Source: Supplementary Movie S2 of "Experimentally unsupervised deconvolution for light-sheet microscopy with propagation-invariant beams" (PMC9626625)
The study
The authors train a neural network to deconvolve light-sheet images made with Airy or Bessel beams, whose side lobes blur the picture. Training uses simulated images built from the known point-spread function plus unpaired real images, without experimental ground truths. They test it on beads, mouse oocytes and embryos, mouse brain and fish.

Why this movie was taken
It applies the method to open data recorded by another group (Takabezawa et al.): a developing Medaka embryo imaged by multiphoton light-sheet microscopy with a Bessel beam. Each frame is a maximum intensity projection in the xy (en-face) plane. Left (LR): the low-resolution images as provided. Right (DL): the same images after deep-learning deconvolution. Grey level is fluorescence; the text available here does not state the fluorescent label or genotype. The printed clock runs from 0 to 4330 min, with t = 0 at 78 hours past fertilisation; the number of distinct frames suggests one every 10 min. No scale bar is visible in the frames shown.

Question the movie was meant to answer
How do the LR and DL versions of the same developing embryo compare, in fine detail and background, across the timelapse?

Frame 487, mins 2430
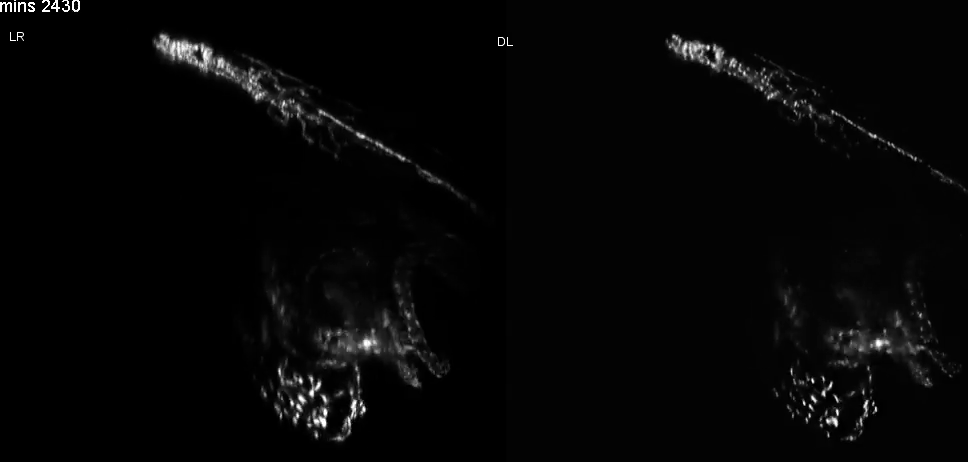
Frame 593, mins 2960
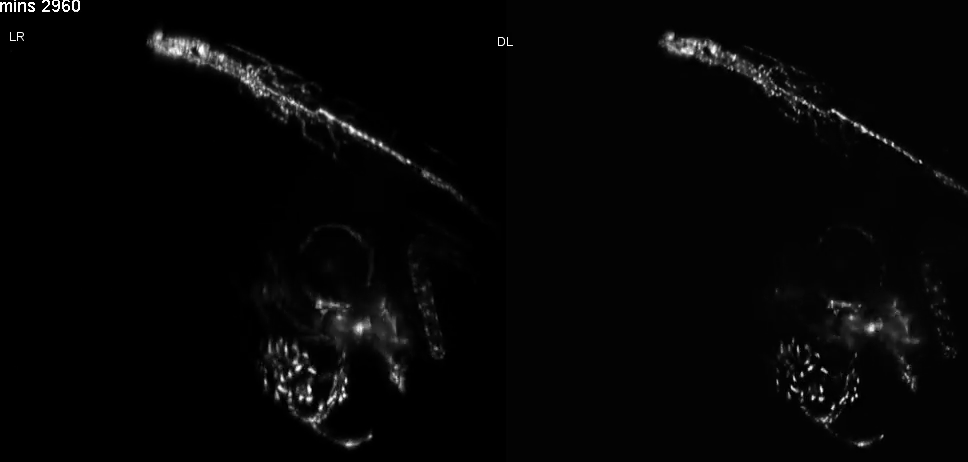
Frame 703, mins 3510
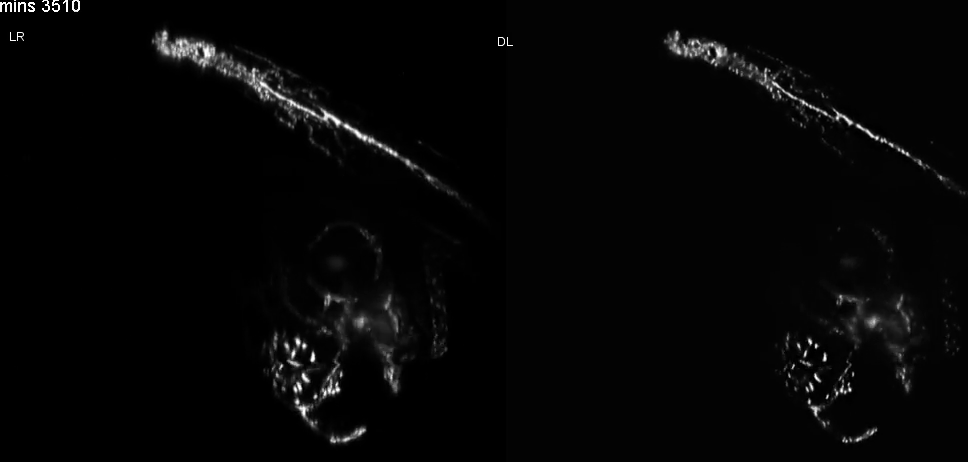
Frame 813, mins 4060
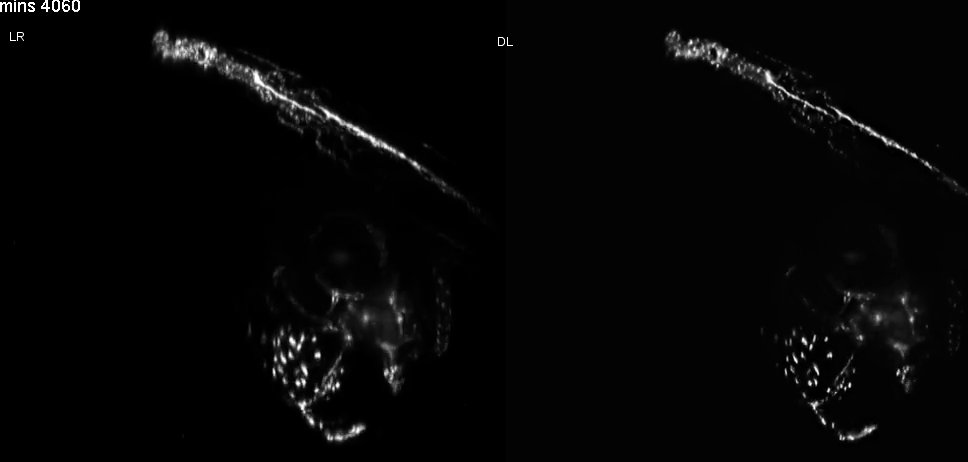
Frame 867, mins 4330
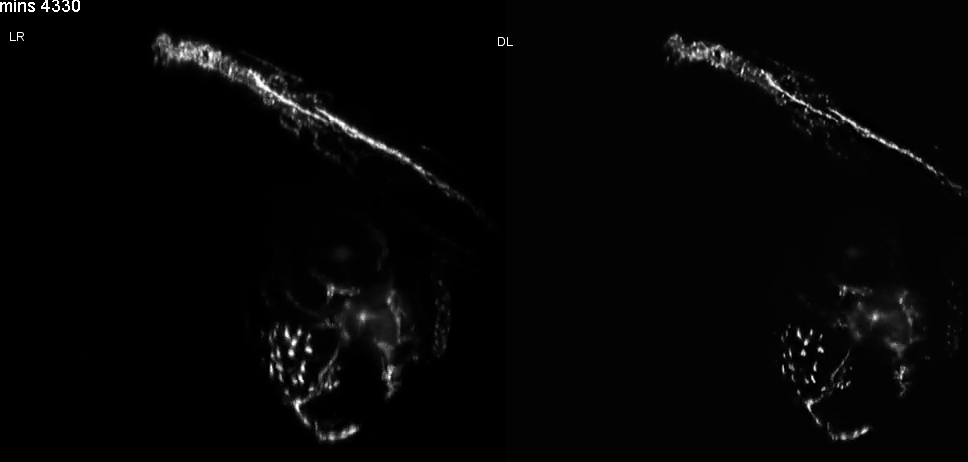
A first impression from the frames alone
Isolated head cells change from crowded streaks to plumper, more evenly spaced cells. Seen: at 2430-2720 min the cells are crowded, elongated and partly strung together. By 3840-4330 min they look shorter, plumper and separated by clearer gaps, without visibly forming tubes. Established: zebrafish have FLT4-pathway-dependent isolated lymphatic endothelial cells on the brain surface (PMC8067019). Medaka pigment cells such as leucophores can also be strongly autofluorescent. Inference: this may be a medaka counterpart of the brain-surface cells spacing themselves by mutual repulsion, or maturing pigment cells. Head tilt changes apparent cell length, so the shape change needs 3D confirmation.

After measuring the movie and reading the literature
Isolated head cells thin out, barely change shape
In one medaka embryo recorded on film, a patch of separate glowing cells on the head shows about a quarter fewer visible cells and fewer touching neighbours after a day or so, but becoming rounder or more regularly spaced was not demonstrated.

The decisive tests could not be run here: 3D shape and spacing, single-cell tracking, a second embryo and a non-transgenic sibling. What follows is seen in projections of one embryo; identity and cause are inferred.

A sheet of bright, separate spindle-shaped spots lies on the head beyond the eye, among fluorescent vessels, and stays non-tubular to the end. The first reader saw crowded streaks become plumper, more evenly spaced cells. I segmented frames 487-867.

Number and contact change. Visible cells fall from about 27 to 19, below the early minimum in 49 of 50 late frames; the fraction bridged to a neighbour falls from 0.39 to 0.21, below the early median in 48 of 50. But the projected sheet shrinks equally, so density is unchanged. Nearest-neighbour distance rises about 14%, yet only 21 of 50 late frames exceed the early range, and it does not rise in the orthogonal view. Spacing variability is flat. Mean spacing relative to a hard-core null rises from 1.22 to 1.31, the only measure that favours spacing.

Shape gives mixed results. Aspect ratio goes from 1.96 to 1.85 and back and forth between windows. The brightest cells shorten, 8.2 to 7.4 px, without widening; cells in the orthogonal view also shorten. The deconvolved aspect ratio is not distinguishable. With sheet extent matched, length is unchanged and width rises slightly, at the limit of the stated 11 µm resolution. Shortening is possible; plumping is not demonstrated.

Early frames are the least stable: the head jumps up to 20 px and twitches smear cells. Count follows sheet extent after frame 600, favouring pose and overlap. Against that, the fall persists when extent is matched, 25.1 to 21.8 cells. Extent is a crude pose measure, so pose and real loss both remain.

The originating paper says its long recording is of FLT4-EGFP medaka, a lymphatic endothelial reporter, in a see-through-based, poorly pigmented strain, which argues against pigment cells. The nearest opened precedent is the zebrafish brain lymphatic endothelial cell, single and non-tubular, which increases with age. I found no statement of repulsion in the cited review. Zebrafish muLECs turn oval when supporting cells are ablated.

Fig. S12 shows the sheet faintly at 50 h without comment. I found no readable medaka description, but the original pFLT4-EGFP paper was not openable. Conclusion: a probable medaka case of a known cell type, with a visible thinning of unresolved cause.

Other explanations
1. Real loss, departure or merging of cells (about 35%, may coexist with pose). For: count falls in both views and after extent matching. Against: no cell was followed dying, leaving or joining a vessel; tracking not done.
2. Mutual repulsion or active spacing (about 7%). For: hard-core ratio 1.22 to 1.31, fewer contacts. Against: density and spacing CV unchanged, extent-matched CV slightly up, xz spacing does not rise. No match for 'repuls' or 'repel' in the first reader's cited review.
3. Developmental rounding (about 15%). For: shorter brightest cells, shorter xz cells, slightly wider LR cells when extent-matched. Against: DL aspect ratio not distinguishable, only 17 of 50 late frames outside the early aspect range, non-monotonic, width at resolution.
4. Leucophores or other pigment cells (about 10%). For: separate bright spindles; ablated retinal pigment fluoresces strongly in another strain. Against: lymphatic reporter on a poorly pigmented background. Needs a non-transgenic control, unavailable.
5. Display scaling or bleaching (about 5%). Against: peaks still reach 255 late; decline survives a halved threshold.

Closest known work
Nearest opened: PMC5457137 (passages), zebrafish BLECs: flt4-positive single cells sprout from ~56 hpf and cover the optic tectum. Same: isolated flt4 cells on a fish head. Differs: species; they spread with age rather than thinning. Left as new: only the probable medaka instance and the falling visible count in one embryo, cause unknown.
PMC8067019 (opened, passages): review; cells stay single, stop moving by 5 dpf, increase in number; no match for 'repuls', 'repel' or 'medaka'.
PMC11220022 (opened, passages): zebrafish supporting cells keep muLECs dispersed; their ablation turns elongated cells to ovals with number maintained. Closest shape result, but after ablation.
PMC5423774 (opened, passages): zebrafish FGPs, same class; keyword search returned no spacing or medaka result.
PMC13565364 (opened, passages): cross-species review; no match for 'medaka', 'Oryzias' or 'teleost'.
PMC8137944 (opened, passages): data source, FLT4-EGFP medaka, trunk lymphatics.
PMC6989586 (not opened; abstract only): mammalian counterpart.
Deguchi 2012 Genesis, pFLT4-EGFP medaka (cited in PMC8137944; not found by search, not opened): may already show these cells.

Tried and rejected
Shape change as the main effect: not supported; small shortening in bright cells and xz, no consistent plumping. Even spacing: CV unchanged and slightly up after extent matching. Pose alone: tested with hull partial correlation and extent matching; weakened but not excluded. Threshold artefact: fall survives a halved threshold. Saturation or dimming: not the cause. Fixed crop: cut off late frames as the head moved, so moving ROIs were used. Orientation change: cells lie about 8-9° from vertical in both periods (resultant 0.66, 0.69). Not attempted: single-cell tracking, because of twitching and pose jumps.

